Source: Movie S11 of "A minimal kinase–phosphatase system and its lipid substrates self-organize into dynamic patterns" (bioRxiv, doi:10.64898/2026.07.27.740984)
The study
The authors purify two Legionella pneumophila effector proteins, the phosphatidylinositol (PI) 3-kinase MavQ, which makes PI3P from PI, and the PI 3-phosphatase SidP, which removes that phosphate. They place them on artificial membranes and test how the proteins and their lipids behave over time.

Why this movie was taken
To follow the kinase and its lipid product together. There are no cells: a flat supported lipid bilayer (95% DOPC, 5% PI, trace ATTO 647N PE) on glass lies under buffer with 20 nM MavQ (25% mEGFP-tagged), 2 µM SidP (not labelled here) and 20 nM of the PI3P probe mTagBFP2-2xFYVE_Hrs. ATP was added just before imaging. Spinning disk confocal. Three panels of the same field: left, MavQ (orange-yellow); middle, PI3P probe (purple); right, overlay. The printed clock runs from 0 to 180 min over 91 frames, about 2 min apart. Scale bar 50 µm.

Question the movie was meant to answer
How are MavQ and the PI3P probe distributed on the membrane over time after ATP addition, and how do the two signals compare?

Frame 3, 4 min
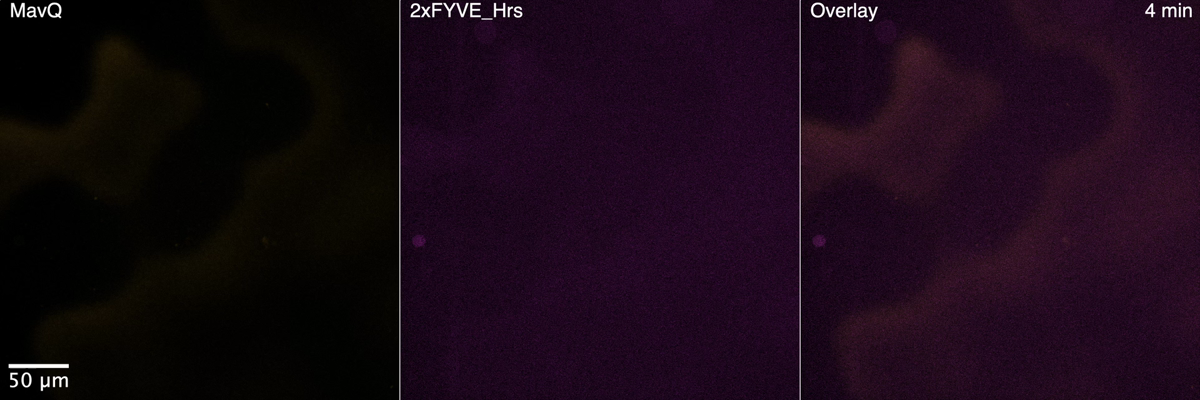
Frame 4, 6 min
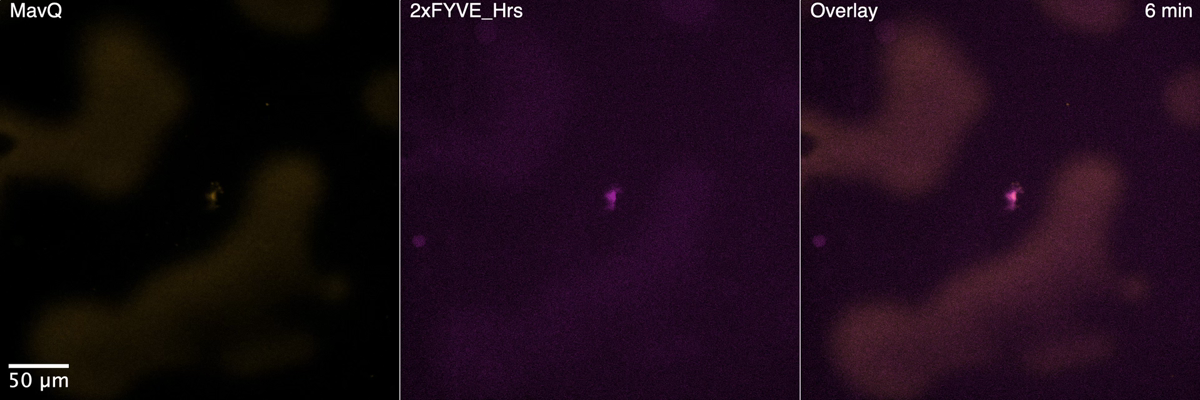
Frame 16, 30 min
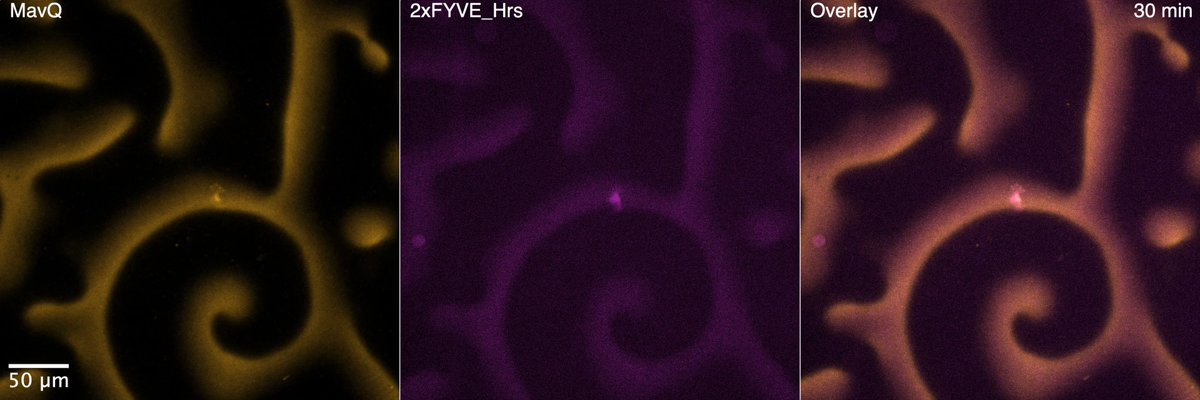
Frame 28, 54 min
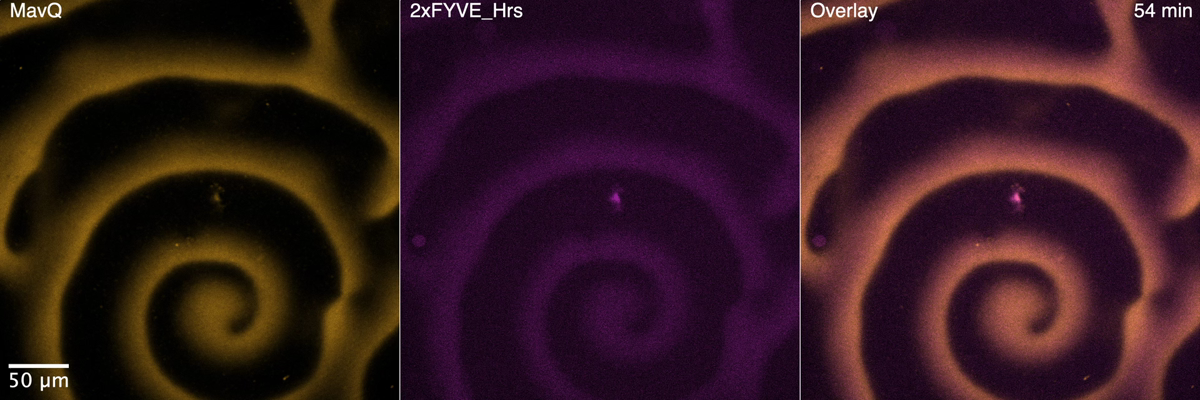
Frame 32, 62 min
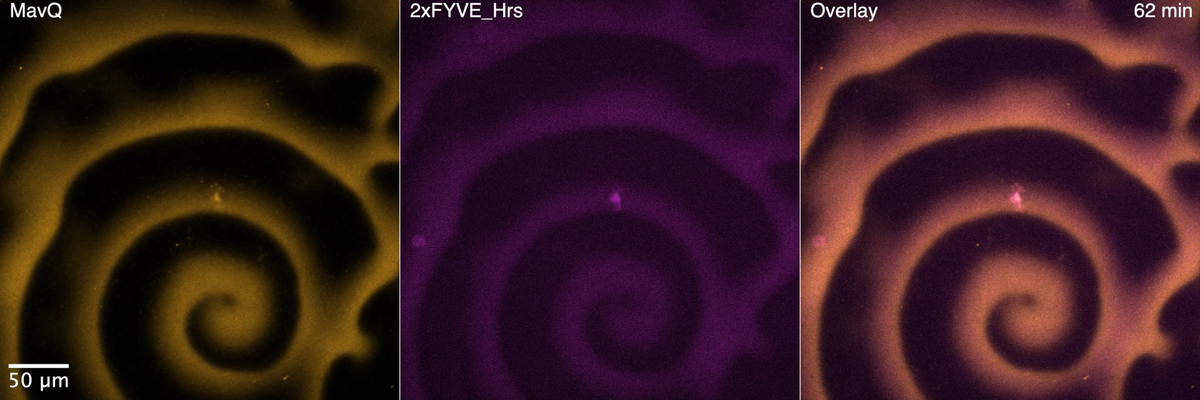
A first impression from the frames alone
PI3P probe peaks and leaves before the kinase, so each wave's rear is MavQ-rich and probe-poor. Seen: each band is relatively probe-rich on its diffuse front and MavQ-rich on its sharp rear. The notes measured the probe edge 2-3 µm and the probe peak about 5 µm ahead of MavQ's, about 1 min at the wave speed, whichever way the wave ran. The reversal with direction argues against channel misregistration. Known: FYVE domains bind PI3P, and SidP removes the 3-phosphate. Inference: MavQ is still accumulating when available PI3P is already falling, so either the kinase is held by more than its product (PI, itself, slow unbinding), or MavQ shields PI3P from the probe. If the kinase outlasts its product, its detachment is a delayed step that could supply the lag a wave needs.

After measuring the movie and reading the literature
PI3P probe runs ahead of its kinase
In travelling waves on an artificial membrane, the signal for the lipid PI3P rises, peaks and falls about 40 seconds before the enzyme that makes it, though a gap between the two camera exposures could produce the same picture and is not excluded.

MavQ makes PI3P and binds it, so the first expectation is that kinase and product travel together, or that the product trails. This movie shows the reverse for the probe signal. Each band has a diffuse front and a sharp rear. The PI3P probe is shifted toward the front: its rear edge lies 2.6 µm, its peak 5.1 µm and its front edge 5.0 µm ahead of MavQ's. The peak leads in 26 of 26 frames and in 8 of 8 directions. At equal MavQ brightness, membrane gaining MavQ carries more probe than membrane losing it in 13 of 13 frames. Blur and saturation do not reproduce this. It repeats clearly in S13 (15 of 15 frames) and only in pooled frames in S17, where 9 of 15 single frames are positive.

The cause is untested. The one fact needed, the time between the two exposures, is not in the movie or in the Methods passages I read. The shift behaves like a time rather than a length: about 0.7 min, nearly constant while wave speed halves, and a nearly rigid shift fits the profile to 3-5%. The first reader's picture, a rear from which the probe leaves early, is only part of it: the front is shifted at least as much, and rising and falling pixels do not differ consistently between S11 and S13.

Two readings remain, equally likely. In one, MavQ follows PI3P by about 40 s on binding and release, and is held for a while by something besides its product. SidP shows no lag against MavQ in S5. In the other, the blue image was exposed about 40 s after the green one. Reversal with direction does not test this, because a late exposure moves the probe forward in every direction. Other channel pairs show zero, negative and positive leads, but none uses the blue channel.

Simple masking by dense MavQ is unlikely: at matched MavQ the order is rising, still, falling in 8 of 8 frames, and denser still regions hold more probe than falling ones. A special bound state at the rear is not excluded.

Fig. 3B already plots the displacement, but the text calls it colocalization and movement in step, and the model pools PI and PI3P. In Dictyostelium, PIP3 follows PI3K2 by 2.3 s, the opposite order.

The deciding step is cheap: read the per-channel time stamps in the raw files. If the gap is a few seconds, the kinase outlasts its product's probe signal, and second-probe and probe-dose tests become worthwhile.

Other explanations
1. Exposure gap (about 40%): the probe image is taken about 40 s after the MavQ image, for example one channel across many wells before the next. FOR: constant time lead as speed halves (10 of 10 frames); a rigid shift fits the profile to 3-5%; similar pooled lead at 5% and 1% PI; in S13 TMR-PI sits at 0.29 min, between MavQ (0) and the probe (0.66). AGAINST: SidP and PE show about zero and TMR-PC is negative, but none uses the blue channel and S5 is TIRF, so they do not bound it. Late leads drift up in S11 and mostly down in S13, but are poorly determined. Methods passages read give no channel order or interval.
2. MavQ hides PI3P from the probe (about 10%). FOR: dense MavQ weakly excludes membrane lipids. AGAINST simple density-dependent masking: at matched MavQ (85-115) probe order is rising > still > falling in 8 of 8 frames, and still regions with MavQ above 120 carry 59.7-78.3 against 53.9-56.5 on falling pixels; they exceed even the rising pixels in 7 of 8 frames (not at 72 min, 59.7 against 60.4). Masking by a different bound state at the rear remains possible.
3. Misregistration, blur, saturation, display scaling (together about 5%): direction, alignment and fits argue against them.
4. Probe perturbation or other (about 5%): slow probe binding would delay the probe, the wrong sign. Dose untested.

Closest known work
- PMC13483921: the source preprint on PMC, read in part through its DOI. Same data; plots the offset, does not discuss it.
- PMC6432713 (opened by keyword): nearest opened independent paper. Dictyostelium Ras/PI3K/PIP3 waves, same kind of measurement (phase orbits, cross-correlation). The order there is the opposite: PIP3 follows PI3K2 by 2.3 ± 1.1 s. What is left as new is a product-probe signal that leads its kinase, by about 40 s, in a purified system, if the exposure gap is excluded.
- PMC9470164 and PMC11405805 (PIP5K product-binding feedback; abstract openings only, not opened): a lipid kinase binding its own product; no waves mentioned there.
- PMC6158289 (MinDE moves membrane proteins; abstract opening only, not opened): wave-driven sorting, different chemistry.

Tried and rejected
Fixed channel shift (rejected by direction). Blur (wrong sign at rear edge). Static saturation (15-18% residual). Density-dependent masking. Lipid exclusion as a clock for the exposure gap: S13 TMR-PI +0.29, S14 TMR-PC -0.27, S15 PE -0.05, S17 TMR-PI -0.40 min differ too much to calibrate the blue channel. Separate rise and fall leads: S11 0.62 and 0.42, S13 0.34 and 0.46 min, no consistent front-rear difference. S17 frame-by-frame leads: 6 of 15 negative, too noisy.

